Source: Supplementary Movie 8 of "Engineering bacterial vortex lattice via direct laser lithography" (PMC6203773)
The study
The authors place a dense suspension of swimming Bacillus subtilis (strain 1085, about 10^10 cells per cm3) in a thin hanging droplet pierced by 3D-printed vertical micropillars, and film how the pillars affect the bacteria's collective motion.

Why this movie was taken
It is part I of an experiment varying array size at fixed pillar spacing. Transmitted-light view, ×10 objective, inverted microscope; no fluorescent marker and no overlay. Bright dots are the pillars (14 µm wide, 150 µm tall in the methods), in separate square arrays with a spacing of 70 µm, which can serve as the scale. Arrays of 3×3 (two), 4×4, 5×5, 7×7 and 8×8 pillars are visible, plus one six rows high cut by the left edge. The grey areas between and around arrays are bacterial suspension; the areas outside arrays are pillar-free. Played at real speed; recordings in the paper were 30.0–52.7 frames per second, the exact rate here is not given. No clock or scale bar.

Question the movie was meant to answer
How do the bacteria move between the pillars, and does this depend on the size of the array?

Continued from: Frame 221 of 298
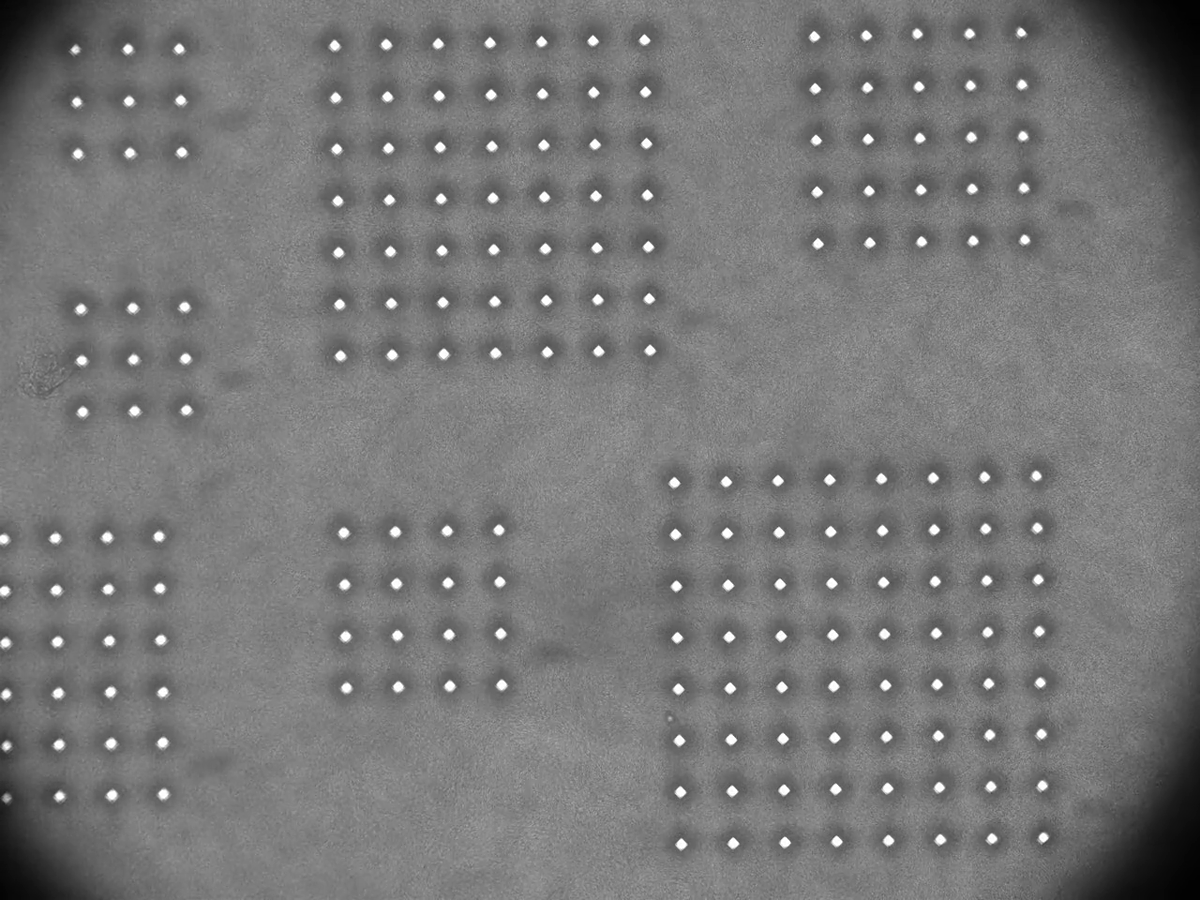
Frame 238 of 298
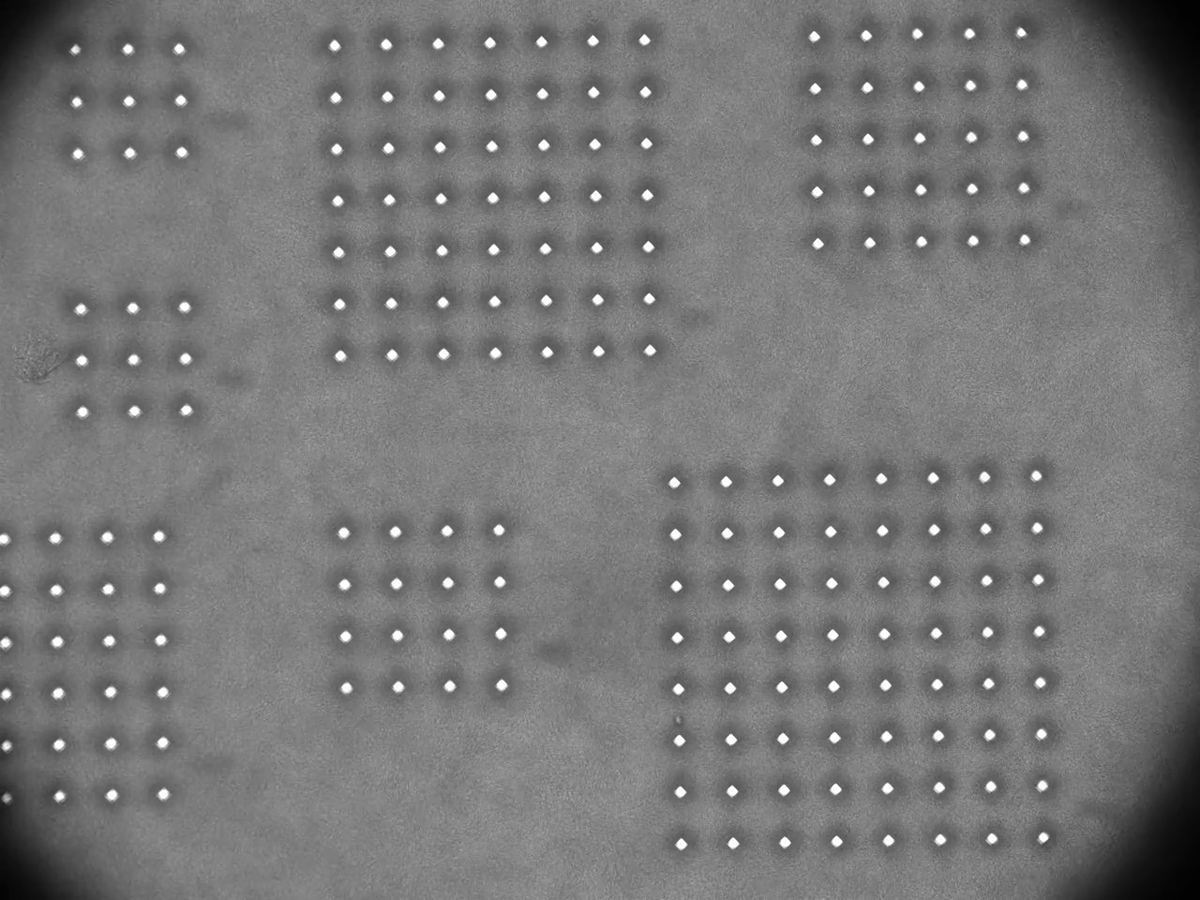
The bacterial whirl just inside the 8×8 array's edge, in the compartment nearest the speck, stops and begins to turn the other way. It had been rotating clockwise almost without interruption; its net rotation now falls to near zero. Meanwhile the speck advances about 10–12 µm and reaches the line of the outer column, between two pillars, so sparse pillars leave a path for material to enter. The 7×7 array keeps about four fifths of its pairs opposed and the upper 3×3 alternates fully, while the 4×4 drops to about half.

The flow beside the lower 3×3 array sweeps the clump along the array's edge instead of simply away from it. The clump shifts roughly 18–24 µm toward the upper 3×3 array, about 30–75 µm/s at the paper's frame rates, while a thin straight thread at its inner end still reaches toward the middle-row pillar. It may be swinging about a loose attachment there, driven by swimmers pushing fluid past the pillar. In the pillar-free region above the 8×8 array, faint dark patches re-form, consistent with renewed local alignment or crowding.

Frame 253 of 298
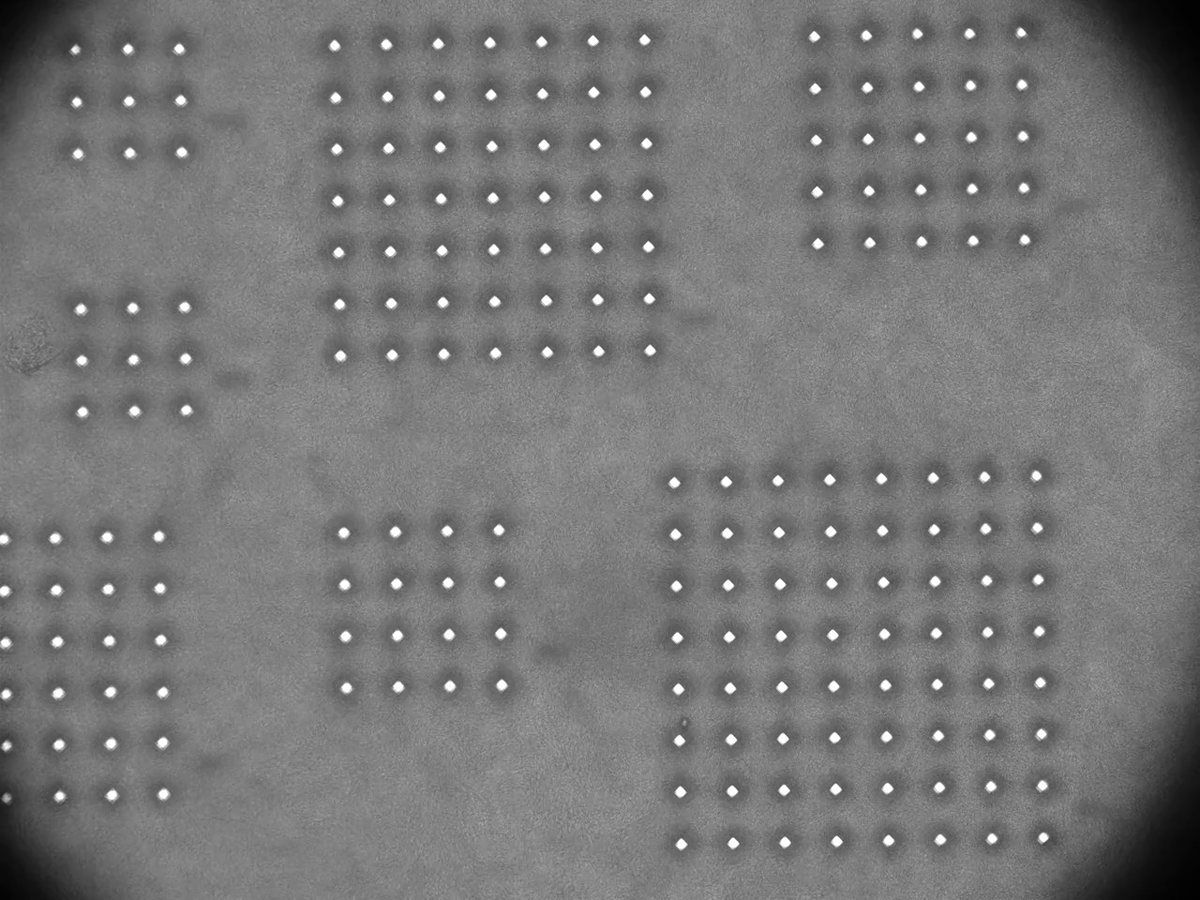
Flow beside the lower 3×3 array pulls the clump's thread clear of its pillar. The clump moves about 15–20 µm farther outward and toward the upper 3×3 array, roughly 30–70 µm/s at the paper's frame rates. Its narrow straight thread still points at the middle-row pillar, but the visible tip now ends outside the pillar's halo, so any attachment has probably released, unless a finer strand remains unseen.

At the 8×8 array's edge the compartment nearest the speck now turns weakly counter-clockwise, having reversed, and the speck advances only about 8–10 µm, just past the outer column, with the bacteria around it moving the same way. The upper 3×3 array loses its full alternation as one compartment reverses, the 4×4 regains about four fifths of its pairs, and the 7×7 slips to about 70%.

A faint oblique streak about 50 µm long, just off one corner pillar of the 4×4 array, gains contrast while staying nearly in place, as swimmers aligning or crowding locally would do. Similar bands formed in pillar-free fluid, so this one is not evidence of pillar guidance.

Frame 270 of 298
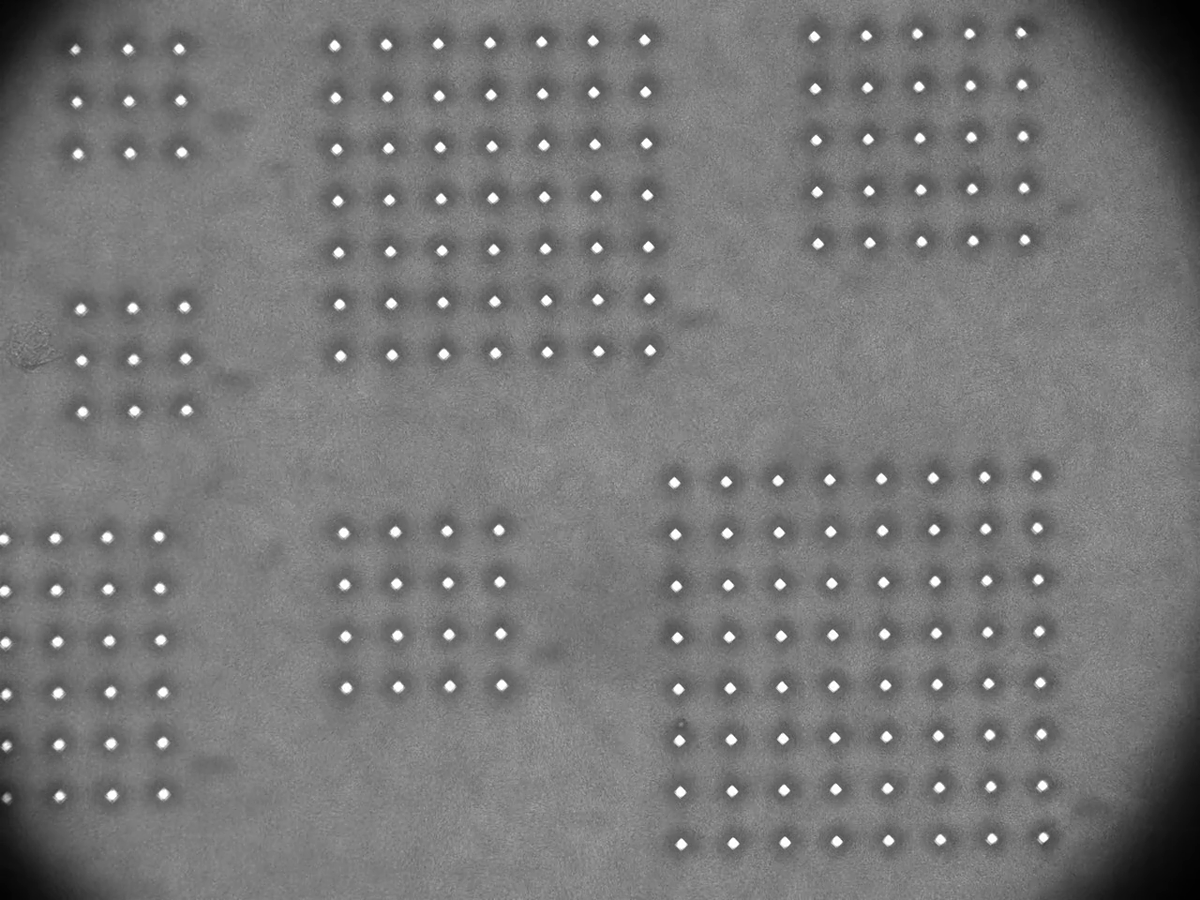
The band of order beside the 4×4 array proves short-lived: the oblique streak off its corner pillar weakens within about 0.3–0.6 s, while other faint dark patches appear beside the 4×4 and 7×7 arrays. Between the pillars, rotation is more durable: about three quarters of pairs in the 4×4 and 7×7 arrays counter-rotate, and in the 4×4 only one of nine compartments has reversed since the last interval. So the pillars seem to steady whirls inside their compartments but not bands outside them.

The speck no longer enters the 8×8 array but moves back about 5–8 µm, onto the line of the outer column. The compartment beside it turns clearly counter-clockwise, and the nearby bacteria have a small outward flow, so a reversed whirl could be turning the speck back; it also fades, and a change of depth may shift its apparent position.

The clump stays within about 5 µm. Its thin thread still points toward the middle-row pillar of the lower 3×3 array, with its tip short of the pillar, so it shows no renewed contact.

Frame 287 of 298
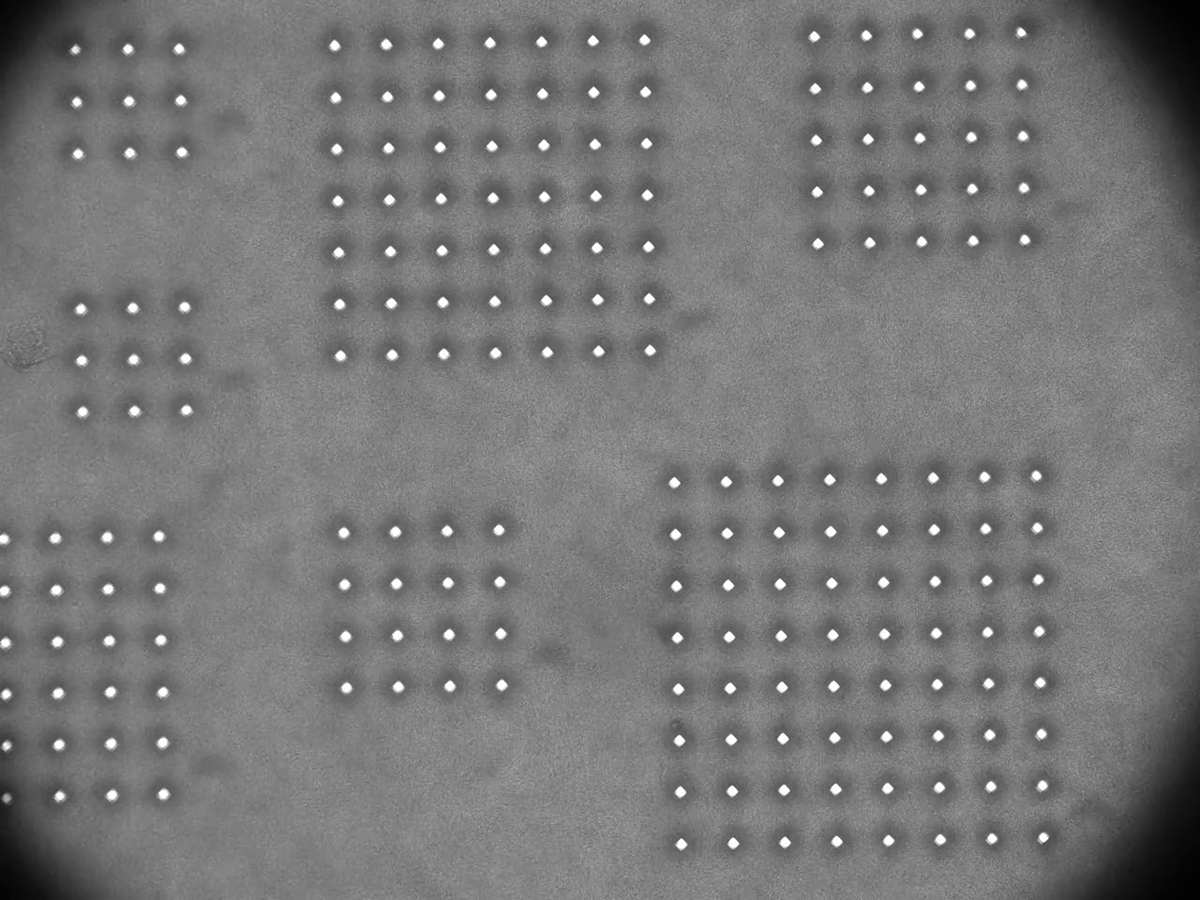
The bacteria keep most of the 7×7 array in alternating rotation, with more than four fifths of pairs opposed, and the 5×5 array, long near chance, reaches about three quarters. The 8×8 remains a little over 60%.

Both tracers ease outward by only 5–8 µm: the clump away from the lower 3×3 array, and the speck along the line of the 8×8 array's outer column. That is about 10–25 µm/s at the paper's frame rates, well below their early speed. The open suspension between them has almost no net flow, so a droplet-wide reversal is not needed; local bacterial streams suffice. The compartment beside the speck still turns counter-clockwise, and the fluid next to the speck moves weakly outward as the speck does. The clump's thread points toward the middle-row pillar, but its visible tip ends short of it.

A small dark spot appears beside another outer-column pillar of the 8×8 array, two pillar spacings from the speck. It may be a briefly crowded patch of swimmers or a particle coming into focus.

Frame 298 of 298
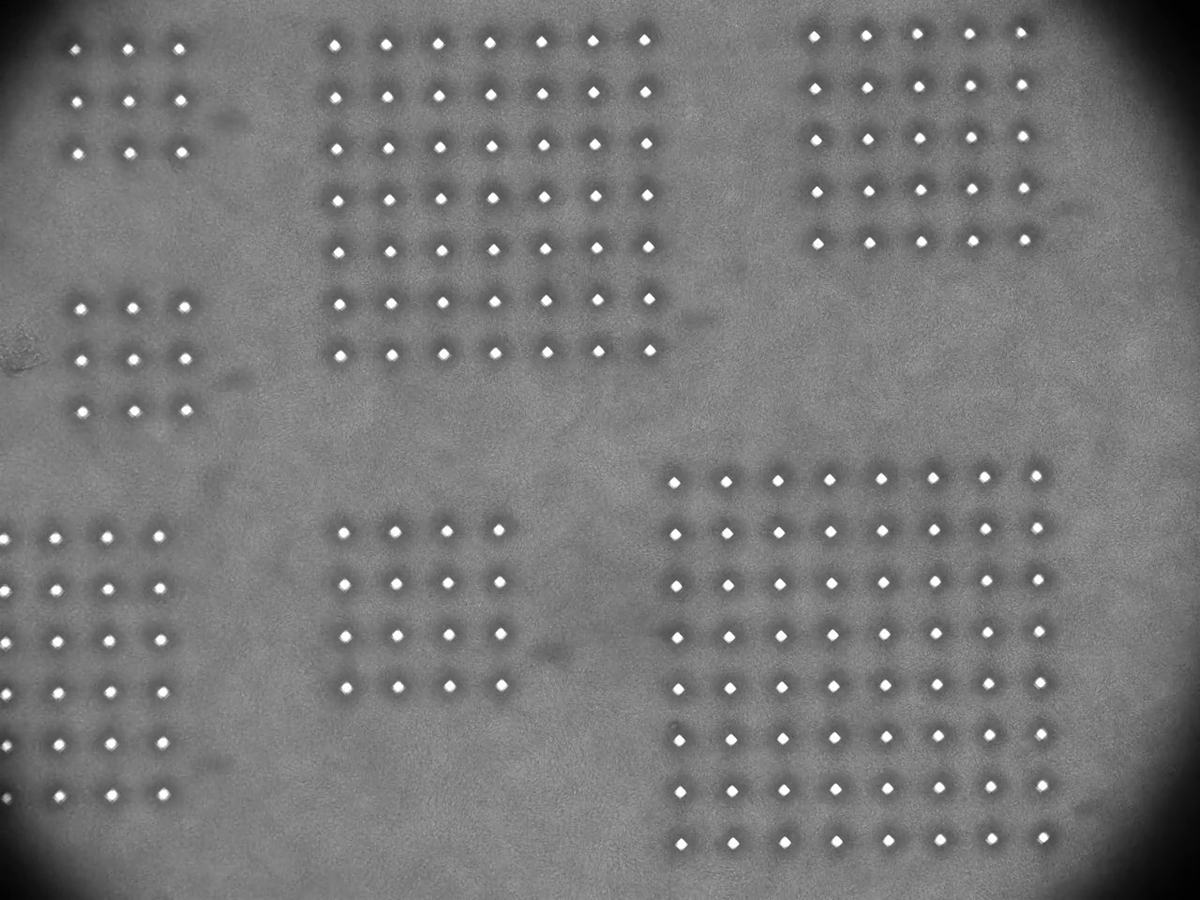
As the movie ends, the bacteria still hold alternating rotation in several arrays while remaking short-lived patterns in the open. In the 7×7 array about three quarters to nine tenths of neighbours counter-rotate, in the 5×5 about three quarters, in the 8×8 a little under two thirds, and the 3×3 arrays are near chance or partly ordered. The compartment at the 8×8 edge beside the speck returns to clockwise rotation, so its reversal lasted only about 1–2 s. Between the 4×4 and 7×7 arrays, faint bands tens of micrometres wide shift and gain some contrast within about 0.2–0.4 s, consistent with swimmers briefly aligning or crowding.

The clump eases about 8–10 µm farther from the lower 3×3 array, roughly 20–45 µm/s at the paper's frame rates, and its thread tip is now some 45 µm from the centre of the pillar it once reached. The speck is dim but stays put, about 20–25 µm from the centre of its pillar, as if in slow fluid or weakly held. The separate dark spot two pillar spacings away also stays in place, which favours a particle held there over the crowded patch of swimmers I suggested.

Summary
Each *B. subtilis* rod swims with a rotating flagellar bundle and pushes fluid along its axis. In a dense suspension, neighbours align through collisions and shared flow, but these flows also bend aligned groups apart. Here, about 6–10 s passes at the paper's frame rates. In the open suspension the bacteria stream at roughly 50–85 µm/s, and their flow loses its direction within about 100 µm and half a second.

Between pillars the same swimmers form whirls, one per four-pillar compartment, and neighbouring whirls tend to counter-rotate. In the 7×7 array this checkerboard spans nearly the whole array throughout. The 8×8 array splits into patches that are out of step with each other, and the 3×3 and 4×4 arrays gain and lose alternation every second or so (4×4 complete in frames 1–34 and again by frame 124).

Two pieces of debris move largely with local streams. A clump meets a 3×3 edge pillar by frame 109, stalls, then leaves from frame 205, drawing a thin thread clear of the pillar. A speck reaches the 8×8 edge at frame 238 and turns back after frame 253.

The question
The bacteria circle within compartments, with neighbours opposed more often than chance. Over the clip, opposed pairs make up about 78% in the 7×7, 72% in the edge-cut array, 70% in the 4×4, 64% in the 8×8 and 60% in the 5×5. The 3×3 arrays, at 54% and 61%, are not distinguishable from chance here. Imaginary compartments in open fluid give 50%, so the pillars cause the alternation. Whirls also last longer: in open fluid a compartment-sized rotation is nearly forgotten after 32 frames (0.6–1.1 s), while in the 7×7 array 27 of 36 compartments keep one sense for at least 80% of the clip.

Size alone does not set order in these seconds, since the 7×7 beats the 8×8. A longer recording of the same field with rotation marked favours larger arrays more, but not steadily: the 8×8 rises to 80–90% opposed while the 7×7 falls to about 60%. In the companion field the larger arrays reach about 90% or more, against 72–82% for the 3×3 and 4×4 ones. Small arrays can order, but their pattern is more easily lost.

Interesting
First, the 8×8 array holds two out-of-step checkerboards, upper and lower, in frames 1–60. Patches that ordered independently would later have to merge, so a large array may order slowly. I am fairly confident of the patches, less of the cause. Following pattern boundaries from the moment of loading would test it.

Second, the whirl at the 8×8 edge reverses around frames 221–288 and then returns, as the speck beside it goes in and comes back. In round wells, this *B. subtilis* strain shows persistent vortices that give way to periodic reversals as the well widens (PMC11929451), so this may be a related instability in a leaky compartment. One reversal is too few to be sure. Varying pillar spacing while timing reversals would test it.

Third, the clump shows curved strands (frame 221) and a straight thread. They could be chains of unseparated *B. subtilis*, which form when the motility regulator that drives cell-separating enzymes is inactive (PMC13277317), or simply fibres. My confidence is low. Membrane staining and a motility-gene reporter at higher magnification would distinguish them.

